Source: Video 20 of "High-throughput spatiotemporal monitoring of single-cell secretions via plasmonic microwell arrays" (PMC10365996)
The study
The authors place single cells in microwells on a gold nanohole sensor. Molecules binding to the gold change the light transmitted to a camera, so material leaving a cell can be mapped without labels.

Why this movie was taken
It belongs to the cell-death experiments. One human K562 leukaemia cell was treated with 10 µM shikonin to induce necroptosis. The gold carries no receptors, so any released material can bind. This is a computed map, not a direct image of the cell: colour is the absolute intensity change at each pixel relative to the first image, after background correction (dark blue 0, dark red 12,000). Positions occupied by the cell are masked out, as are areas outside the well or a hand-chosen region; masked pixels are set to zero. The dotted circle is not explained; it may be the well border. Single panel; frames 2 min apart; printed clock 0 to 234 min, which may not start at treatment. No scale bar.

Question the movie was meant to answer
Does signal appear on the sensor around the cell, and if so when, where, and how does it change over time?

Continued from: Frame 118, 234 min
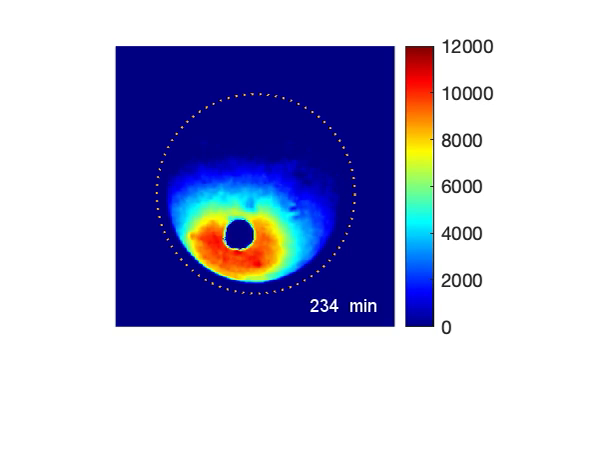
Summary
A living K562 cell keeps its contents behind its plasma membrane. Shikonin is meant to trigger necroptosis, in which, from other work, MLKL permeabilises that membrane; in K562 cells a necroptosis inhibitor, but not a caspase inhibitor, reduces shikonin killing [PMC7521527]. Here, escaping material that sticks to bare gold is mapped around the masked cell. Until 20 min the gold showed no broad release, only a small particle that settled away from the cell by 10 min. Between 20 and 22 min a strong halo appeared beside the cell, and by 24 min it had widened to about mid-well. The membrane had probably failed, spilling most of the detectable contents within about four minutes. By 30 min the spread was nearly over. The layer then stayed near 10,000 beside the cell, near zero on the far side, with a nearly constant total until 234 min. Within it, the wall side slowly fell about 5% and the mid-well side rose about a fifth. Other changes were local: particles that passed, settled or vanished, including one beside the cell at 88 min and several after 130 min.

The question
Yes, strong signal appears around the cell. It starts between 20 and 22 min, expands by 24 min, nearly stops by 30 min and persists to 234 min. It is highest beside the cell and toward the nearest wall, and near zero on the far side. The frames at 20, 22, 24, 30, 36 and 234 min show this clearly. The movie therefore answers when, where and how the signal changes, at two-minute resolution and outside the masks. It only partly answers what happened to the cell. The study's light movie of this cell shows its dense centre paling in the same two minutes, and its map of an apoptotic cell stays hundreds of times weaker in total, so one lytic burst is well supported. The released molecules and the pathway are not identified. The delay after treatment is unknown: a second necroptotic cell's map also jumps at 22 min, so clock zero may have been set from the burst.

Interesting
First, the spill stayed beside the cell although free protein should cross the well quickly. Sticky proteins or bulky complexes may be captured locally while less sticky contents escape detection. I am fairly confident of local capture, less of its cause. Cells expressing fluorescent cytosolic protein and HMGB1, on bare and passivated gold, would test it.

Second, the release was brief. In other necroptotic cells HMGB1 leaves either within 10 min or over more than 100 min [PMC6551708], and this cell resembles the burst mode. The study's second necroptotic cell kept adding signal for hours; here the total stayed flat, while the layer shifted slowly toward mid-well. That could be a trickle with slow loss elsewhere, redistribution or uneven drift; confidence is low. Cell-free wells pre-coated with lysate would show drift alone.

Third, particles appeared before and long after the burst, some mobile and two settled on the layer by 228 min. The corpse may be fragmenting slowly; confidence is low because one arrived before the burst and outside debris fits too. Membrane and DNA labels before treatment, plus cell-free wells, would reveal their origin.

